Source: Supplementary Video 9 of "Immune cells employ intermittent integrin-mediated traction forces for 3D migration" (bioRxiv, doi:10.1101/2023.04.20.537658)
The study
The authors film human immune cells, mainly natural killer cells, moving through amniotic membrane tissue, collagen gels and carbomer gels, and measure cell movement and the forces cells exert on their surroundings. Carbomer gel, made of cross-linked polymer particles, serves as a non-adhesive 3D environment for comparison with collagen.

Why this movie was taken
It is part of the physical characterisation of the carbomer gel itself; the caption describes beads in gel and mentions no cells. Fluorescent carboxylate-modified beads (orange dye, 540/560; 0.1 µm according to the video caption, although a related figure legend says 1 µm) are mixed into 1.5 ml carbomer and imaged by confocal microscopy. Beads appear white on black, in a single panel. There is one frame every 15 s, 240 frames, with the printed clock (min:s) running from 00:00 to 59:45. Scale bar 10 µm.

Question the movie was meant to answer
How are the beads distributed in the gel and how do they move over time, and what does this say about the structure of the gel on the micrometre scale?

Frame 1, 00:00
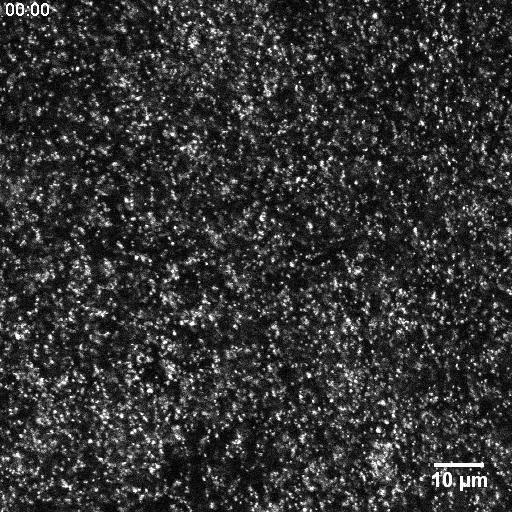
The system is a cell-free carbomer gel, seeded with fluorescent beads as tracers of its internal structure. Carbomers are generally cross-linked polyacrylic acid particles that swell in water, because their charged carboxylates repel each other and draw in counter-ions and water, until the particles press together. Such a packing behaves as a soft solid at rest but yields when pushed hard enough, and it offers cells no specific adhesion ligands. The carboxylated beads are also negative, so they probably bind the polymer weakly. If the mesh inside the particles is too fine to admit them, they should collect in the fluid-filled gaps between particles. The experiment asks where beads can go, and whether they diffuse, stay caged or move together with the gel.

At the start, beads occupy the whole plane at high density but unevenly: clusters and short, curved rows border bead-poor patches roughly 2 to 6 µm across. These patches could be swollen particles that exclude beads, though chance clustering or bead aggregation could look similar. Optical blur keeps spot width from settling the bead size. One frame cannot show mobility; a free 0.1 µm bead in water would diffuse many micrometres in 15 s, so any patches that persist would point to confinement.

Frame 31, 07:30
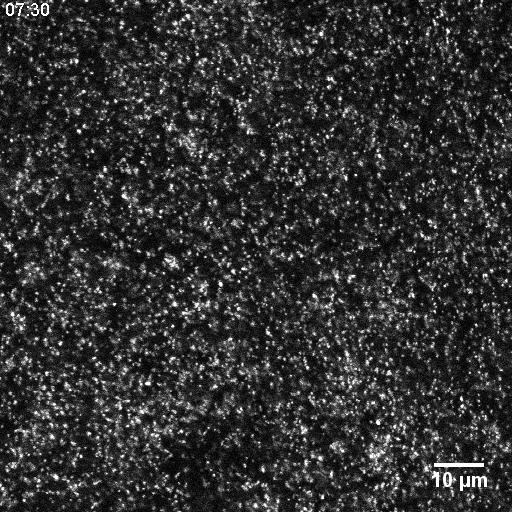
The gel keeps its organisation and holds part of its beads fixed, while the rest rearrange locally. The whole field shifts by about 1.5 µm by 07:30; once this common motion is allowed for, roughly three in ten spots reappear within 0.3 µm after 75 s, far more than chance would give, and nearly as many after 5 minutes. These beads are probably lodged in the polymer or stuck to it. The other spots cannot be matched from one frame to the next, so these beads move at least a few tenths of a micrometre in 15 s, and perhaps much more, or leave the plane. The carbomer therefore seems to offer two environments, one that grips beads and one that lets them pass.

A bead-poor region about 15 µm across and several bead-rich neighbourhoods persist and shift with the fixed beads, suggesting slow gel creep or stage drift. Because so many sharp spots stay in the plane, slow focus drift cannot explain the turnover around them.

Many of the smaller bead-poor patches, a few micrometres wide, also last and travel with the field, so they are not simply chance clustering; some may be swollen polymer that keeps beads out.

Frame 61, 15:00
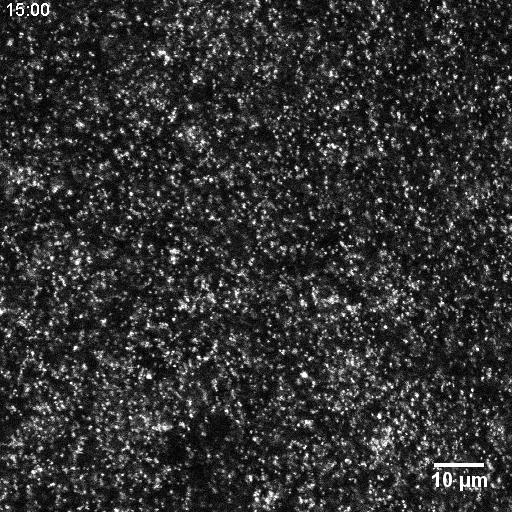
The gel keeps its architecture for another 7.5 minutes, and its fixed beads keep their places within it. The whole field moves on by about 1.4 µm without obvious internal flow or mixing: the bead-poor region, its bead-rich neighbours and many single spots travel together. About a quarter of the spots in a frame can still be found at the same place in the gel 15 minutes later, so these beads are trapped or bound rather than slowly diffusing.

Between them, other beads change at every 15 s frame, yet together they keep filling the same patches, a few micrometres wide, and keep avoiding the same gaps. A likely explanation is that mobile beads exchange through fluid pockets around nearly stationary swollen polymer. Exclusion of this kind can keep a pattern in place however fast the beads move, so a lasting pattern does not by itself mean that the mobile beads are slow.

Other carbomer gels have been described as compact regions of aggregated particles with little free solvent beside more open ones (PMC11276194), which would fit trapped beads next to mobile ones, although the polymer here is unlabelled.

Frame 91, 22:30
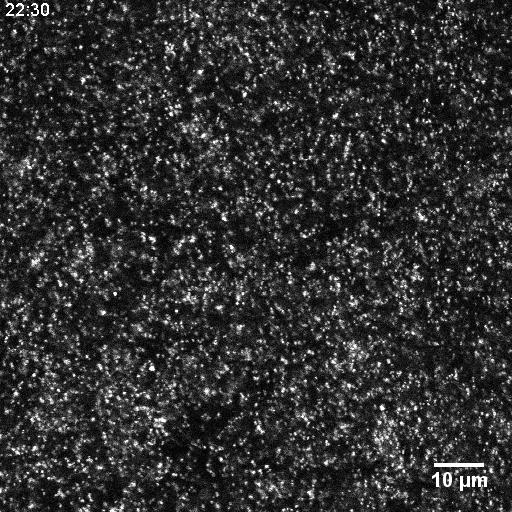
The gel still holds its coarse pattern and its fixed beads while the mobile beads exchange around them. One unusually bright spot, just up and to one side of the large bead-poor region, is the clearest of hundreds of trapped tracers; it is probably an aggregate or a bead lodged in polymer. It creeps steadily by about 1.8 µm in this interval, and the bead-poor region, bead-rich neighbourhoods and fixed single beads move by the same amount in the same direction. Polymer and trapped tracers therefore move as one body, through slow gel creep or stage drift.

Individual fixed beads stay sharp and within a few tenths of a micrometre of their sites in most frames, so the focal plane is nearly steady and the changing spots between them reflect real bead movement. These mobile beads replace one another within 15 s, and exchange through fluid gaps around a slowly shifting gel is the likeliest reading. The bead-poor region's ragged outline, with finger-like extensions, keeps its general form, so the gel shows no sign of coarsening.

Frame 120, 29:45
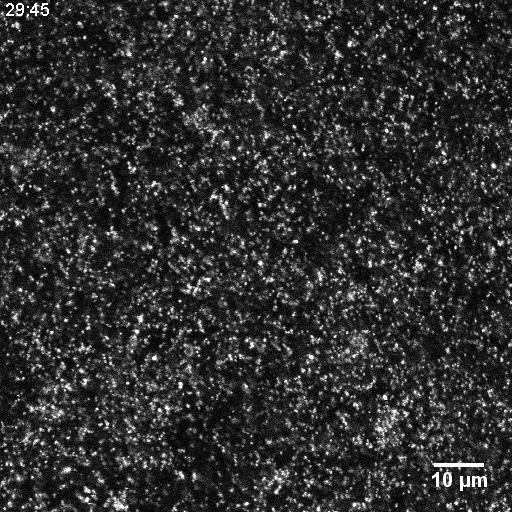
The gel continues to shift as a single body while its mobile tracers keep exchanging places. The persistent bright spot, the bead-poor region and the fixed beads all move about another 2 µm in the same general direction, slightly faster than before, which makes almost 7 µm since the start. Different quarters of the field agree to within about 0.3 µm over the whole half hour. Such uniform motion fits stage drift or creep of the whole gel better than local yielding, where neighbouring polymer particles would slide past one another.

Most fixed beads seen in the first minutes are still at the same sites in the gel, so trapping lasts at least half an hour. The remaining beads still change within 15 s. That sets only a minimum mobility: a free 0.1 µm bead in water would spread over more than 10 µm in that time, and both hindered and nearly free movement through fluid gaps remain possible.

The bead-poor region fills only slightly, from about 55% to 60% of the field's mean signal since mid-recording. A slow change of focal depth, a few beads entering, or fluctuation could each explain so small a change.

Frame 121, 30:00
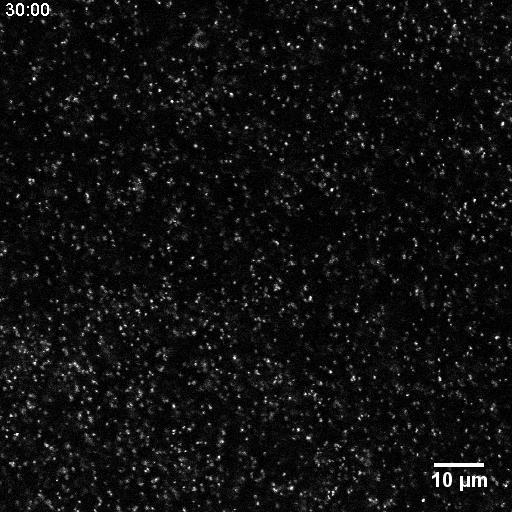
The gel itself probably did not change here; the view did. Within a single clock step the beads become much sparser and dimmer everywhere, and the pattern that had moved as one body by almost 7 µm in half an hour is gone: neither the large bead-poor region, its bead-rich neighbours, the persistent bright spot nor the many fixed beads can be found, even if the whole field is allowed to shift. Bleaching would dim beads where they sit, and local yielding would not replace the whole field at once. The break falls exactly halfway, after 120 frames, so a second recording from another place, depth or sample has probably been joined on, though a sudden focus or stage jump is possible. Motion should not be measured across 30:00.

The new plane is also uneven, with beads denser toward the lower left and sparser across the middle, so patchiness is not peculiar to the first field. With neighbours farther apart, it also allows a second test of whether fixed and mobile beads coexist.

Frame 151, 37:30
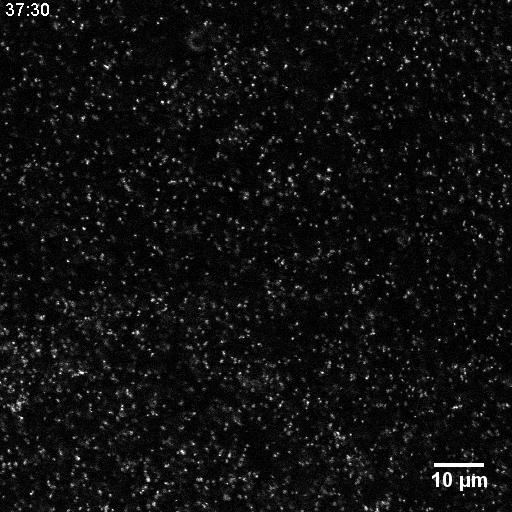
The gel again contains fixed and mobile beads, so the behaviour of the first half recurs in this sparser field. The field drifts sideways by about 1.8 µm, and the bead-rich zone toward the lower left, the poorer band above it and many single beads move together. Once this motion is allowed for, about a quarter of the spots reappear within 0.3 µm after 75 s, against about one in twenty by chance. Most others are replaced within 15 s, so trapping and exchange occur side by side.

One larger object near the top is a second kind of probe. It is a small crescent at 30:00, becomes brightest around 32:30, then fades into a wider ring about 4 µm across by 37:30. It is probably an aggregate moving through focus, though a bead-coated polymer particle could look similar. Relative to the fixed beads it strays by about 2 to 3 µm and returns by 37:30. A free object of this size in water would probably wander more than 10 µm in this time, so the gel seems to hold it loosely.

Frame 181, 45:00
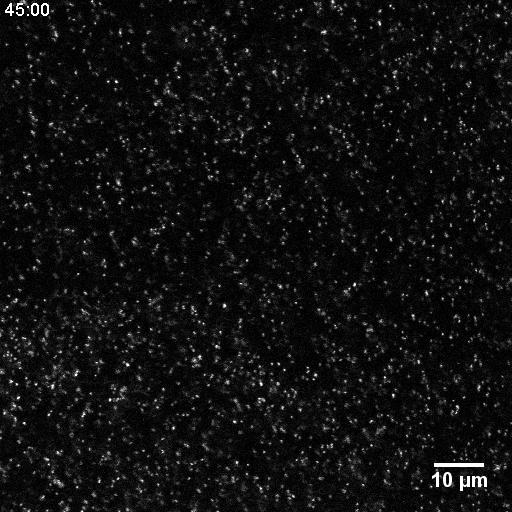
The gel maintains its uneven bead density for another 7.5 minutes without visible internal flow or coarsening, while the whole field drifts sideways by a further 1.2 µm or so. The boundary between the bead-rich lower-left zone and the poorer band shifts with the fixed beads, so this pattern belongs to the sample more than to uneven illumination.

The set of fixed beads lasts less well here than in the first field: after 15 minutes only about one spot in eight is re-found, against one in twenty-five by chance, and many of the original sites dim gradually over several minutes. Slow movement of the focal plane would do this; beads working loose would probably vanish more abruptly, but some release cannot be excluded.

The larger object near the top persists as a dim ring, becoming hard to see by 45:00. It moves with the field and stays within about 2 µm of the same place in the gel, which still fits loose confinement, although its blur makes small shifts uncertain.

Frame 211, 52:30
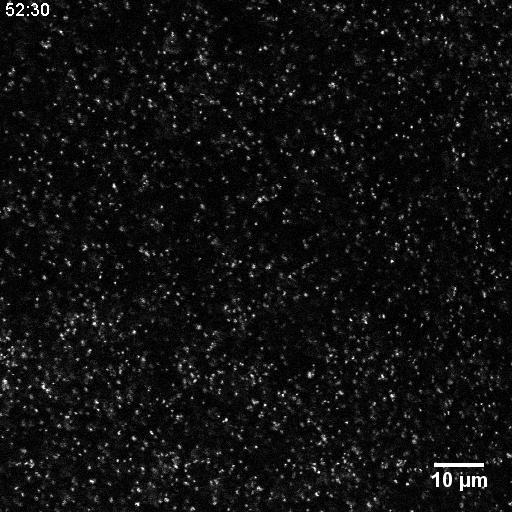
The gel keeps its uneven bead distribution for another 7.5 minutes, drifting sideways by about 1.2 µm with its bead-rich lower-left zone, poorer band and remaining fixed beads together. Between the fixed beads the mobile ones are still replaced within 15 s, yet they keep returning to the same neighbourhoods and avoiding the same gaps. That turnover gives only a lower limit on their speed, a few tenths of a micrometre in 15 s. The lasting contrast gives no upper limit, because a pattern set by where the polymer admits beads would survive even rapid diffusion.

The larger object near the top reappears as a faint ring from about 47:30, some 2 µm sideways from its position at 45:00. About half of that is the drift of the whole field; within the gel it has moved only about a micrometre. This strengthens the case for loose confinement, since free diffusion of so large a body in water would have carried it some 20 µm over this half of the recording.

Fixed beads, which stay still long enough to average, are only about 0.6 µm wide including optical blur. That argues against 1 µm beads and fits the 0.1 µm in the caption.

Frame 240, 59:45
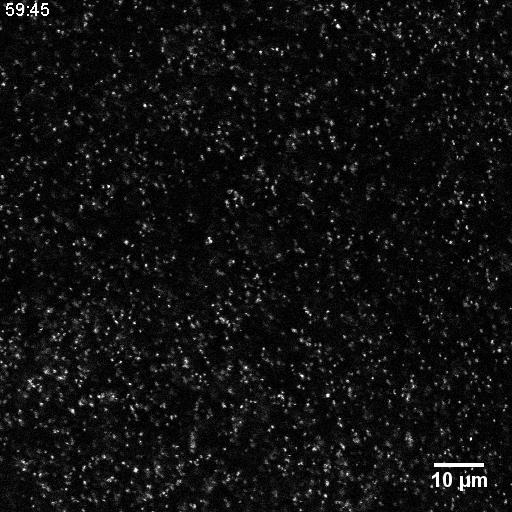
The gel ends the recording as it entered this half, keeping its coarse unevenness without visible yielding or coarsening. The whole field has drifted sideways by a further 1.3 µm, over 5 µm since 30:00, and the denser zone toward the lower left has moved with it. Some fixed beads from the start of this half are still in place, but far fewer than in the first field, and many others have appeared, as expected if the plane has moved slightly in depth. Mobile beads still change from frame to frame.

A faint line of signal roughly 10 µm long is clearest within the rich zone at 59:45. A shorter smear occupies the same place in the gel through the preceding minute and at times since about 41 minutes, so it probably marks a lasting narrow pocket or polymer edge where beads gather, rather than an object caught moving. The larger object near the top can no longer be identified with confidence.

Overall, the movie fits a mechanically quiet gel that traps some beads and lets others move among persistent pockets. Whether these are pores between swollen particles or looser regions within the polymer remains unresolved, because the polymer is unlabelled.

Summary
The system is a cell-free carbomer gel: polymer particles, generally swollen by charge and water, probably form a soft solid that negatively charged beads probe from within. From 00:00 to 29:45 the whole field moves as one body by almost 7 µm, through slow creep or stage drift, without visible local yielding. Within this moving frame, about a quarter of the spots are beads that stay fixed, many for the full half hour. The others are replaced within 15 s, yet keep filling the same small patches and avoiding the same gaps, including a bead-poor region about 15 µm across.

At 30:00 the whole field is replaced in one clock step by a sparser, dimmer one, so a second recording was probably joined on. It drifts over 5 µm in another direction and again mixes fixed and mobile beads, though its fixed beads fade sooner, probably because the plane shifts in depth. A ring-like object about 4 µm across travels with the gel and strays only about 2 to 3 µm within it until it is lost.

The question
The movie answers partly. Beads fill both planes unevenly, over micrometres to tens of micrometres, and each pattern lasts about half an hour and moves with the gel, with neither internal flow nor coarsening. Two bead populations appear. Fixed beads are probably lodged in or stuck to polymer, or to the glass if the plane lies close to it; mobile beads exchange through persistent pockets. This fits a gel that is heterogeneous on the micrometre scale, with gripping or excluding regions beside more open ones, as described for other carbomers (PMC11276194). Frames 15 s apart give only a minimum speed for the mobile beads, a few tenths of a micrometre per frame, so neither their diffusion nor the pore size can be determined, and particle outlines are unseen because the polymer is unlabelled.

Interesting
1. The bead-poor region is at least as wide as a typical natural killer cell. A related legend reads lasting dark patches as stiff inclusions; the movie supports exclusion of both fixed and mobile beads, but does not report stiffness. If it is swollen polymer, cells would have to deform, displace or go around it. Confidence is high that it is real structure, low on its stiffness. Labelled carbomer with local indentation or active microrheology would test this.

2. Both fields shift by 5 to 7 µm without cells, almost uniformly. The shift is certain; its cause is not, though uniformity favours stage drift. It could be subtracted from cell-force measurements. Fixed markers on the coverslip, imaged with beads for an hour, would separate creep from stage drift.

3. Beads of supposedly one size are either held for many minutes or gone within 15 s. Local environment or binding may therefore matter as much as size, and the ring-like object suggests that bodies of several micrometres are confined everywhere they sit, although one object is weak evidence. Fast 3D tracking of beads from 0.1 to 5 µm, with neutral as well as carboxylated surfaces, would separate binding, caging and free movement.

